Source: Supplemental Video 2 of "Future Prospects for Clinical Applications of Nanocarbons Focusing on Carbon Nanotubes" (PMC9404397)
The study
A perspective on how the safety of nanocarbons as biomaterials can be tested. One method it presents is an isolated lymphatic vessel perfusion system, used to watch nanomaterials inside a vessel and the response of the vessel.

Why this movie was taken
It illustrates that system. An afferent lymphatic vessel of a rat iliac lymph node was cut to a 2–3 mm piece, tied at both ends to glass micropipettes in an organ chamber, and bathed in warm aerated Krebs' solution (37.5–38.5 °C) with an inside pressure of 6 cm H2O. It is filmed by light microscopy with a camera; there is no fluorescent marker, and the grey levels are transmitted light. One round field of view shows the vessel running left to right. The supplement describes one recording of the vessel itself and the perfusion of a nanomaterial dispersion; this file is probably the perfusion recording, but this is not certain, and the nanomaterial is not named. No clock or scale is printed; frame interval and scale are not given.

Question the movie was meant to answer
How do the vessel wall and any material inside the vessel behave over time?

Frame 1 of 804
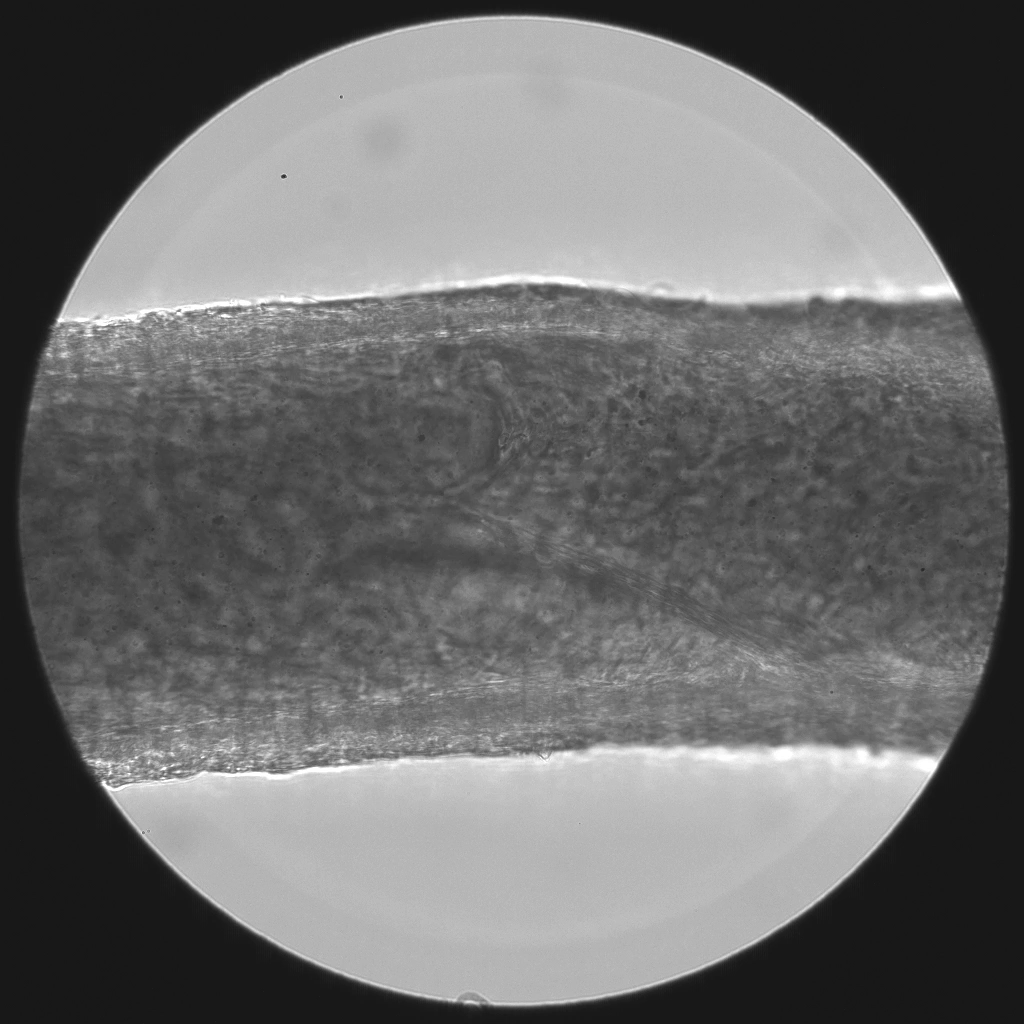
A collecting lymphatic is a small pump. Its endothelium lines the lumen, lymphatic muscle cells wrap around it with connective tissue outside, and paired valve leaflets divide it into segments. In other collecting lymphatics, pressure stretches the muscle, pacemaker depolarisations open calcium channels and trigger brief contractions, and the valves turn each squeeze into one-way flow toward the node. Endothelial nitric oxide tunes this rhythm. Warmth, oxygen and 6 cm H2O of pressure keep that machinery working in this cut piece, so the experiment can ask whether the wall keeps beating, and whether material inside is carried along or sticks to the lining.

Here the vessel is held open: the wall forms a fibrous, lengthwise-streaked band along each margin, with a wide lumen between. The lumen is strongly light-absorbing. In the companion recording, what appears to be the same vessel, with the same strand and fold, has an almost clear lumen under equal lighting, so here it is most likely filled with the nanomaterial dispersion. An oblique fibrous strand crosses the lumen to the lower wall, and a curved fold lies near its upper end; together they are probably a valve. The wide calibre suggests a filled, relaxed vessel, but one frame cannot give the contraction phase. The fine dark specks could be clumped material, cells or dirt in the optics; movement will separate these.

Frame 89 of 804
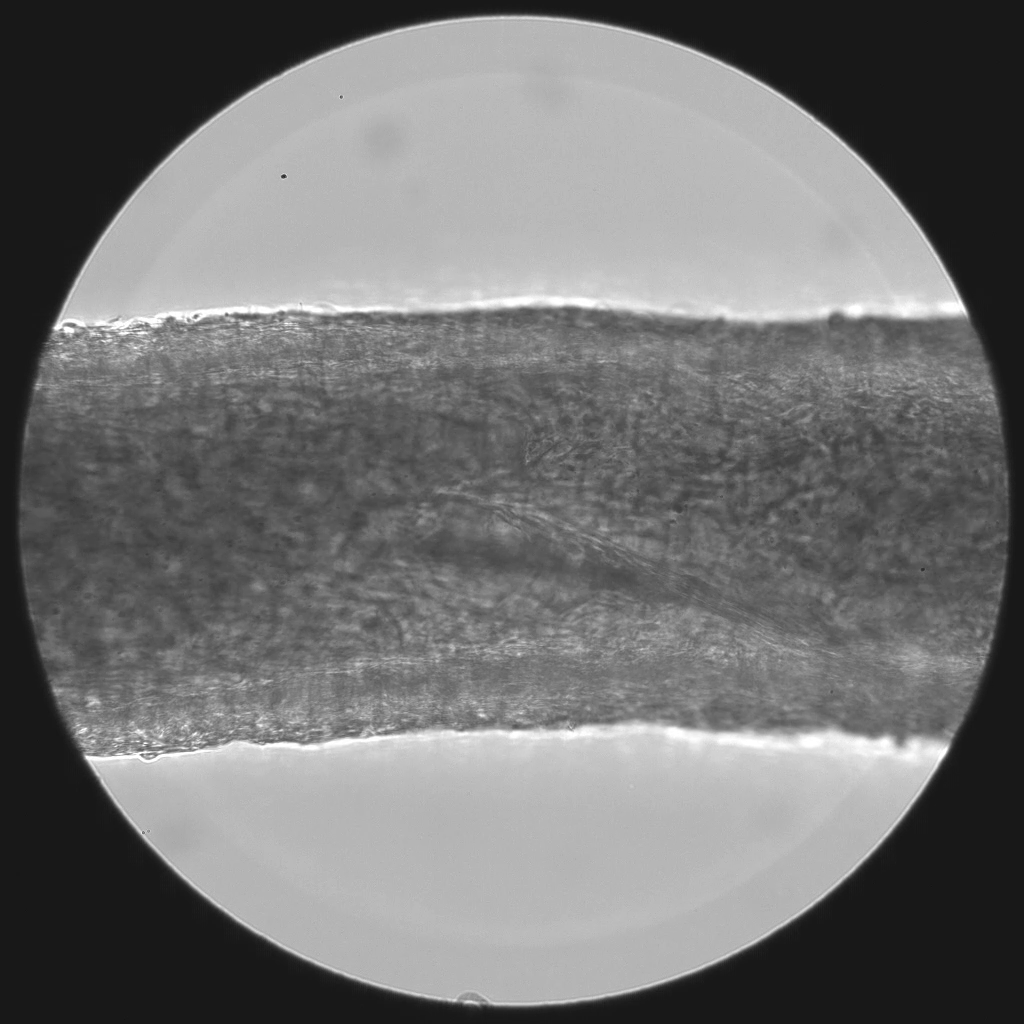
The lymphatic muscle appears to be ending its filling phase and starting a squeeze. The vessel first widens by about 4%, then both walls turn inward, slowly at first and fastest just before this frame, leaving it about a tenth narrower than at the start. Because the opposite margins converge, this is narrowing rather than sideways drift. Filling followed by accelerating constriction suggests a phasic beat: in lymphatic muscle elsewhere, calcium entry activates myosin through calmodulin and myosin light-chain kinase. A fall in inside pressure could also narrow the vessel, so recovery and repetition are the test.

While the vessel is full and its wall nearly still, small dark specks stream through the lumen, all in one direction: from the foot of the oblique strand toward the curved fold and beyond, at up to about 2% of the vessel's width per frame. The contents are therefore loose and flowing. With the wall still, something outside this stretch must drive them, probably muscle further along or a small pressure difference between the pipettes. As the walls turn inward the stream stops, and near the strand's foot specks begin to move back. The lumen also lightens, as expected when absorbing contents are squeezed out. The curved fold fades, which does not establish that a leaflet opened or closed.

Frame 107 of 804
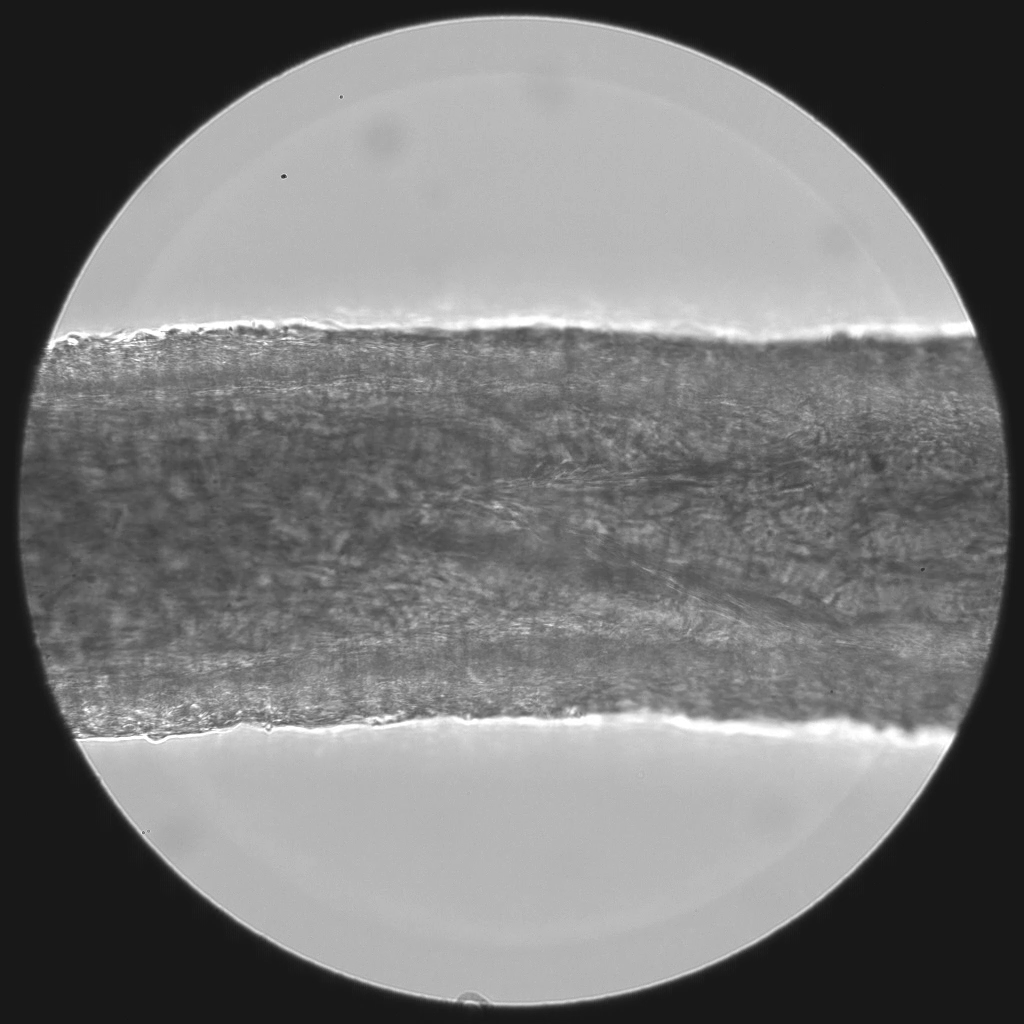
The lymphatic muscle keeps shortening around the vessel, which favours the phasic squeeze proposed earlier. Both walls continue inward and the vessel loses roughly another 8% of its width, with the upper margin moving further. The narrowing is still speeding up slightly, so this is the fast part of the beat. No relaxation has appeared, and a pressure fall still cannot be excluded.

As the circumference shrinks, a second lengthwise strand emerges in the upper half of the lumen and meets the first in a V. These may be the attachment lines of paired valve leaflets; in lymphatic valves the commissures extend downstream (PMC10915029), which would tentatively put outflow toward the V's apex, the way the specks streamed during filling. Alternatively, the squeeze is folding slack lining. The contents now move the other way: specks on the V's open side drift away from the valve, at roughly half a percent of the vessel's width per frame, much faster than the wall slides lengthwise. A small dark clump beside the upper strand shifts the same way, so it is probably loose aggregated material or cells in the lumen rather than something stuck to the lining. The squeeze is pushing part of the contents back from the valve.

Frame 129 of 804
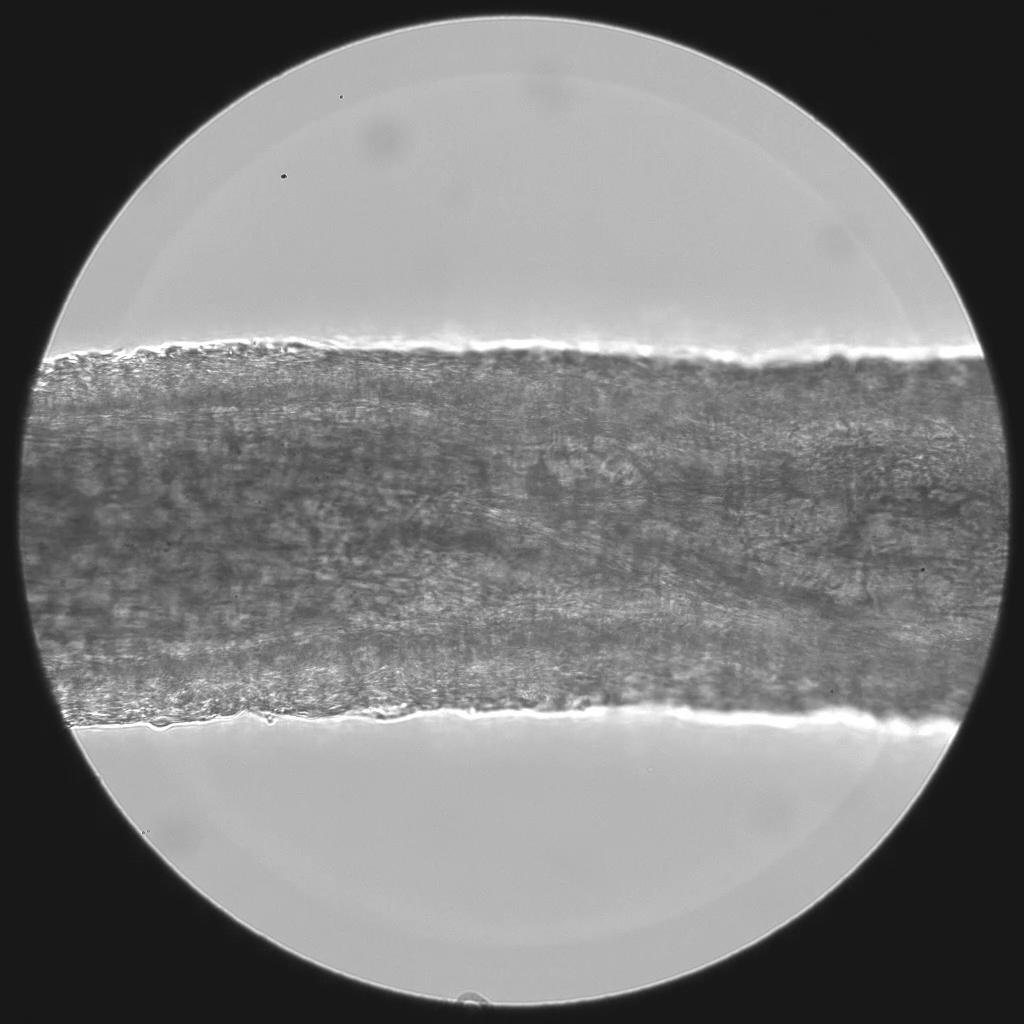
The lymphatic muscle is still shortening. Both walls keep moving inward and the vessel loses about another 8% of its width, somewhat more slowly than before, with the upper margin again travelling further. The margins narrow together along the visible segment, with no obvious travelling constriction. That fits electrically coupled muscle cells firing almost together, as in other collecting lymphatics, but falling inside pressure would look the same until the vessel refills.

The dark clump keeps moving toward the V's open end, ever more slowly as the squeeze slows, so it rides in the fluid and has not adhered. On the apex side, specks first edge back toward the valve, then turn and leave it in the outflow direction. Fluid thus ends up leaving the valve region both ways, as expected if the valve closes after a brief reflux, although no leaflet is seen shutting.

The wall gathers as its circumference shrinks: fine crosswise striations become more widespread, probably bunched circumferential muscle, and a pointed dark patch and small curled fold appear beside the presumed valve, well away from the moving clump. The lower valve strand persists while the upper one breaks up and fades, so its identity stays open; the wall's movement through focus could also hide it.

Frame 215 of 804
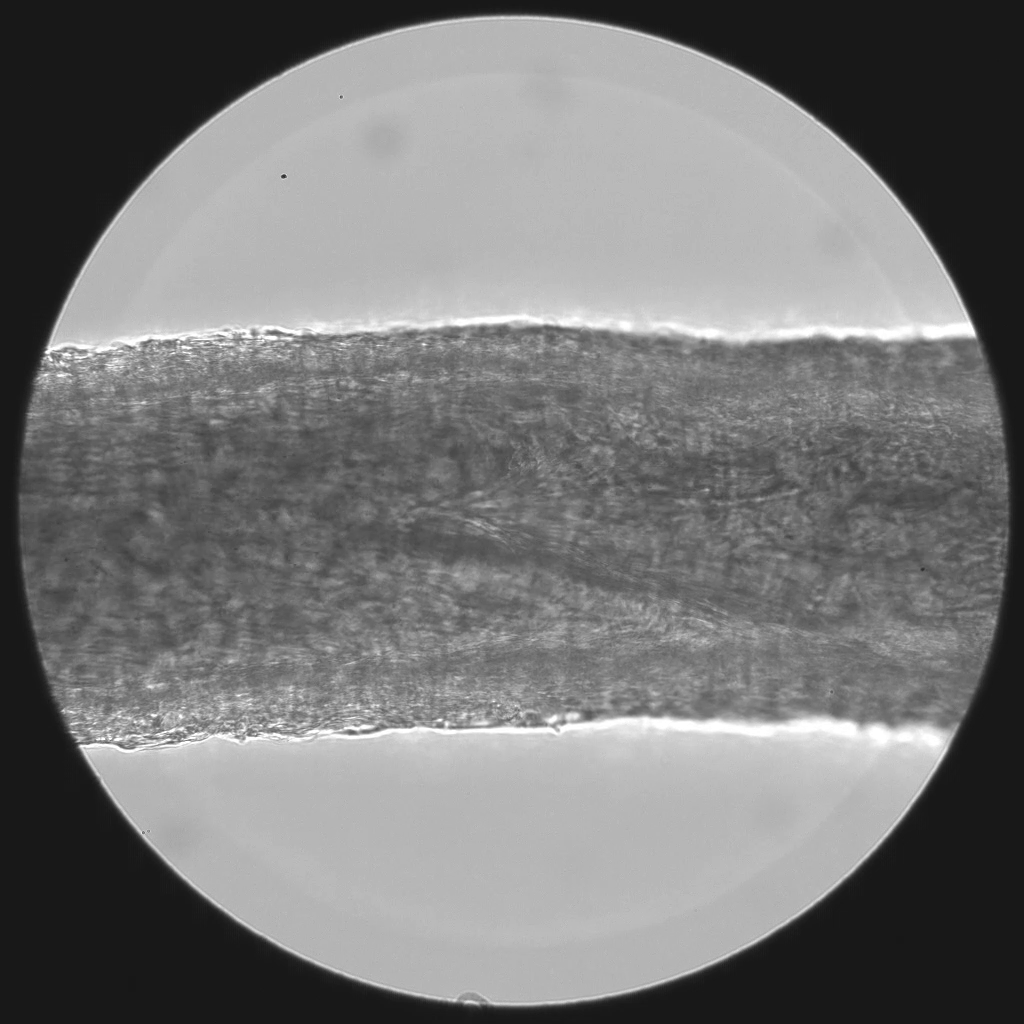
The lymphatic muscle has passed its peak and is now relaxing, which was the missing half of the beat. Both walls creep inward by about 6% more, hold almost still at about 70% of the filled width, then move apart with growing speed, regaining a little over a third of the lost width. If the vessel is round, its outer cross-section has fallen by half. The lumen has probably lost more, because its darkness, a measure of the depth of absorbing contents, falls to about half: a strong pump stroke. Recovery along the whole visible segment favours a phasic contraction over a lasting pressure fall, although only repetition can exclude a brief pressure dip. Underneath, calcium is probably being cleared and myosin dephosphorylated, letting the inside pressure stretch the wall open again.

The contents follow the wall. Specks on the apex side move outward until the squeeze stalls, all flow nearly stops at the peak, and as the walls part, specks on the V's open side turn round and head toward the valve. Reopening is probably drawing fluid in, as shown for recoiling lymphatics elsewhere (PMC5608746).

As the wall unfolds, the valve strand sharpens and part of its V-shaped partner returns, so its fading probably reflected folding or focus, but leaflet motion remains unproven.

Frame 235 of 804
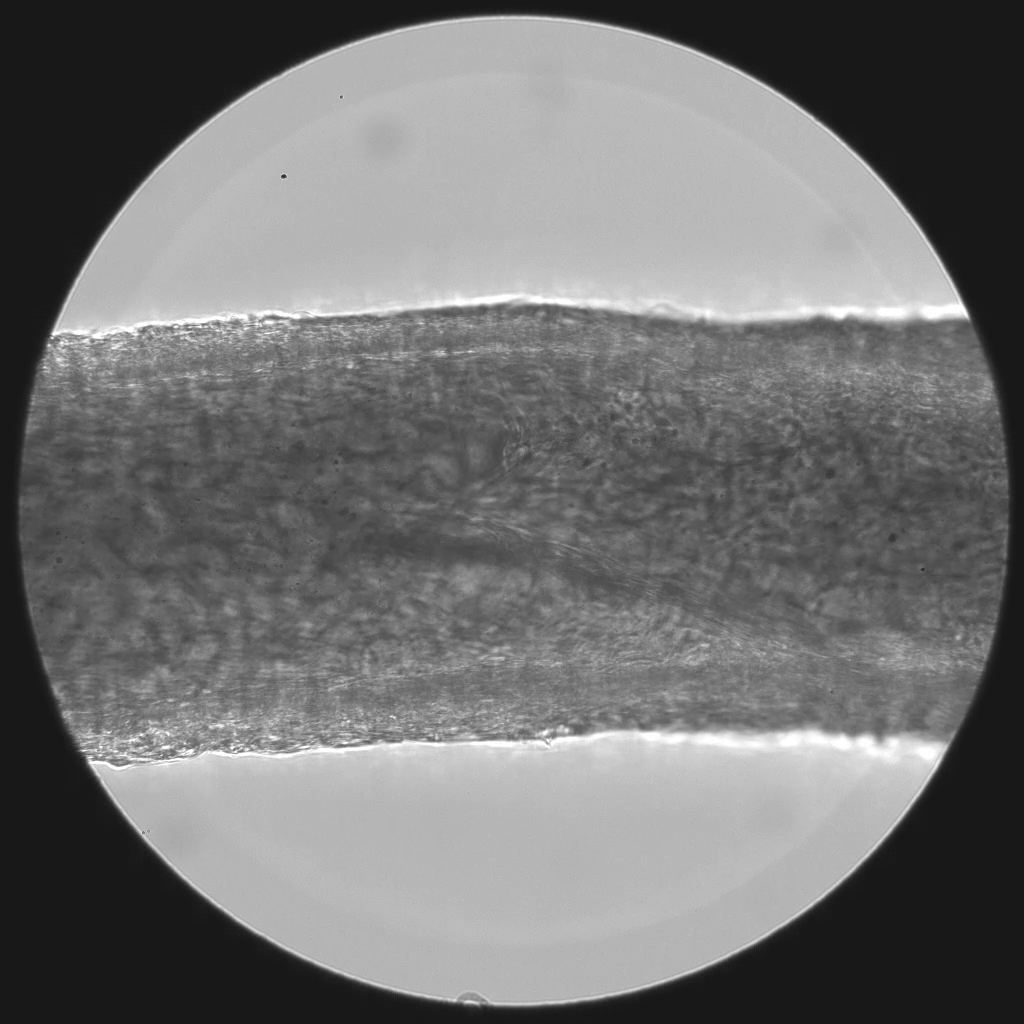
The lymphatic muscle keeps relaxing and the segment refills. Both walls move outward together and by similar amounts, and the vessel widens by about another 9%, recovering roughly 60% of what the squeeze took from the filled width. The whole visible length opens at once. Probably few myosin cross-bridges are still holding tension, so inside pressure stretches the wall back; in other collecting lymphatics this diastolic filling readies the next beat.

Most specks on the V's open side now travel toward the valve, at around 1% of the vessel's width per frame. Filling therefore draws material in from the open end. A few slower spots beside the valve creep the other way; shifting wall texture or a local swirl could explain these. One distinct dark speck becomes visible at the end.

As the wall stretches, the crosswise striations soften, as expected if they were bunched muscle. The curved fold beside the valve strand returns, while the upper strand of the V breaks up. That strand shows only at intermediate widths, so it may be slack lining folding or crossing focus, and the paired-leaflet reading stays open. Some tiny dots stay fixed while the wall moves and are probably dirt in the optics. Nothing is seen to stick.

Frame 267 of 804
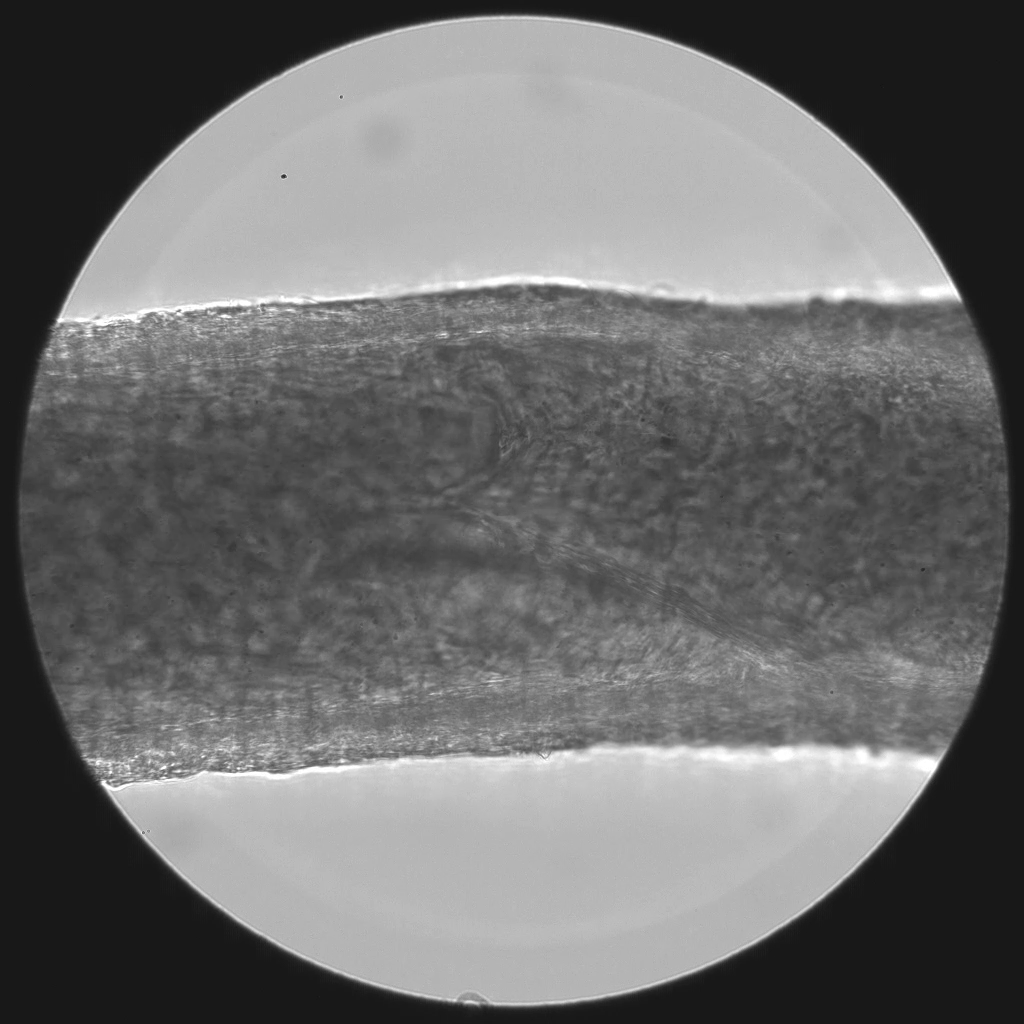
The lymphatic muscle is finishing its relaxation, and filling slows as the vessel reopens. The margins separate by about another 8–9%, more gradually than before, bringing the width close to where the movie began. Recovery of the full squeeze points to one phasic beat with no lasting constriction, though a second beat is still needed to exclude a brief pressure dip. The slowing is probably set by the wall: as muscle tension falls, stretched collagen and elastic fibres increasingly resist the inside pressure.

As the wall stretches, the oblique strand sharpens and the curved fold becomes a fuller arc meeting its upper end, much as at the start. Their joint return supports a structure anchored in the wall, probably a valve leaflet base, but shows no opening or closing.

Material keeps entering from the V's open side. One dark speck can be followed toward the valve at about 1% of the vessel's width per frame, past wall texture that barely moves lengthwise, so it is carried by fluid and not attached. The small granular cluster beside the fold stays with the wall and could be wall cells or material held there from before; its origin cannot be read.

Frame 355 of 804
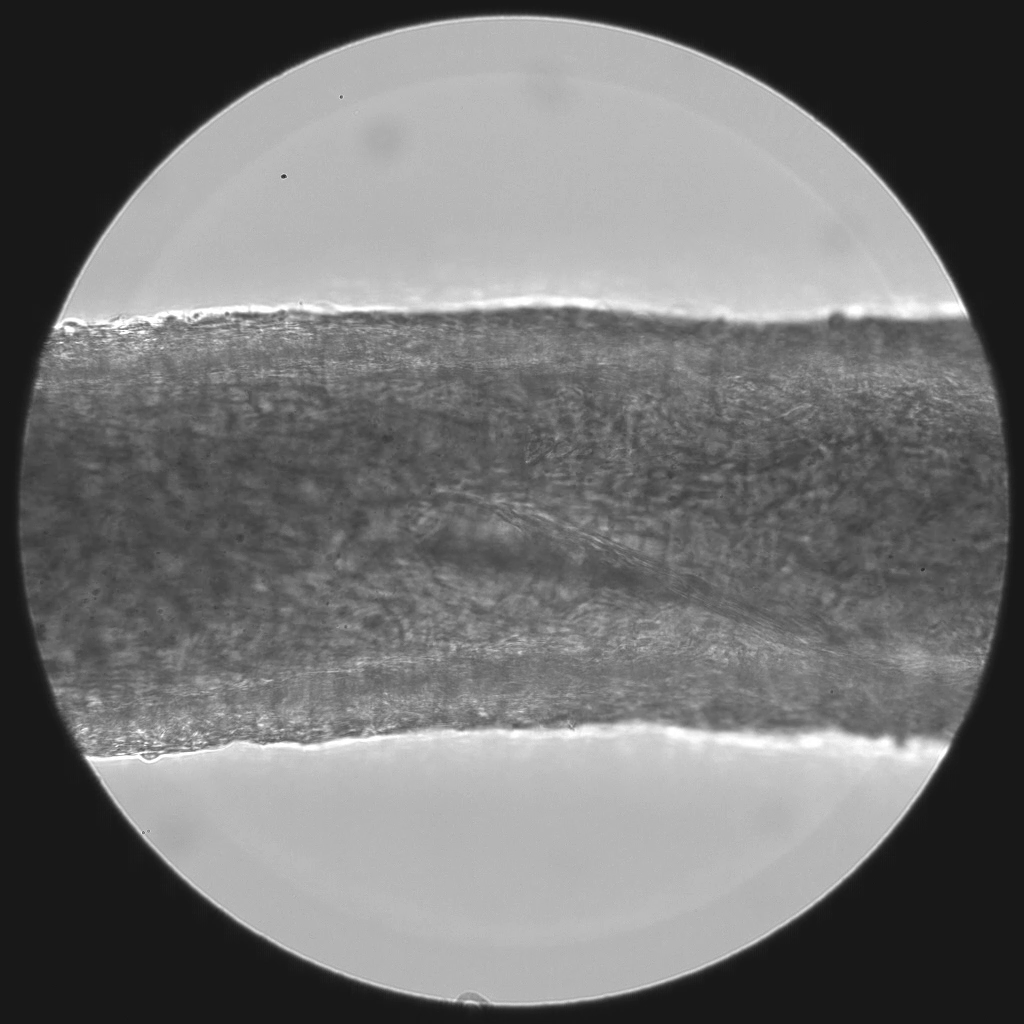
The lymphatic muscle starts a second beat, the repetition needed to support a rhythmic pump. The vessel first completes its filling, widening by only a few percent, and stays nearly still. Both walls then turn inward together, slowly and then faster, leaving it about a tenth narrower than at the previous note. That nearly matches the stage reached at frame 89, so one cycle lasts roughly 266 frames. A repeated pressure dip could imitate this, but is less likely at a set inside pressure. Underneath, a pacemaker depolarisation probably reopened calcium channels after the quiet pause; in other collecting lymphatics, such pauses let the chamber fill.

The pause is when forward transport is clearest. On both sides of the valve specks stream toward and beyond the V's apex, fastest on the apex side at about 2% of the vessel's width per frame, and none is followed the other way. The valve is therefore probably open, and the drive comes from outside this still stretch of wall. On the open side the stream dies as the walls begin to move in, while it runs on slightly longer beyond the valve.

As the wall shortens, crosswise striations return and the curved fold fades again while the oblique strand persists, probably following wall deformation or its shift through focus. No speck is seen to stop and stay on the lining.

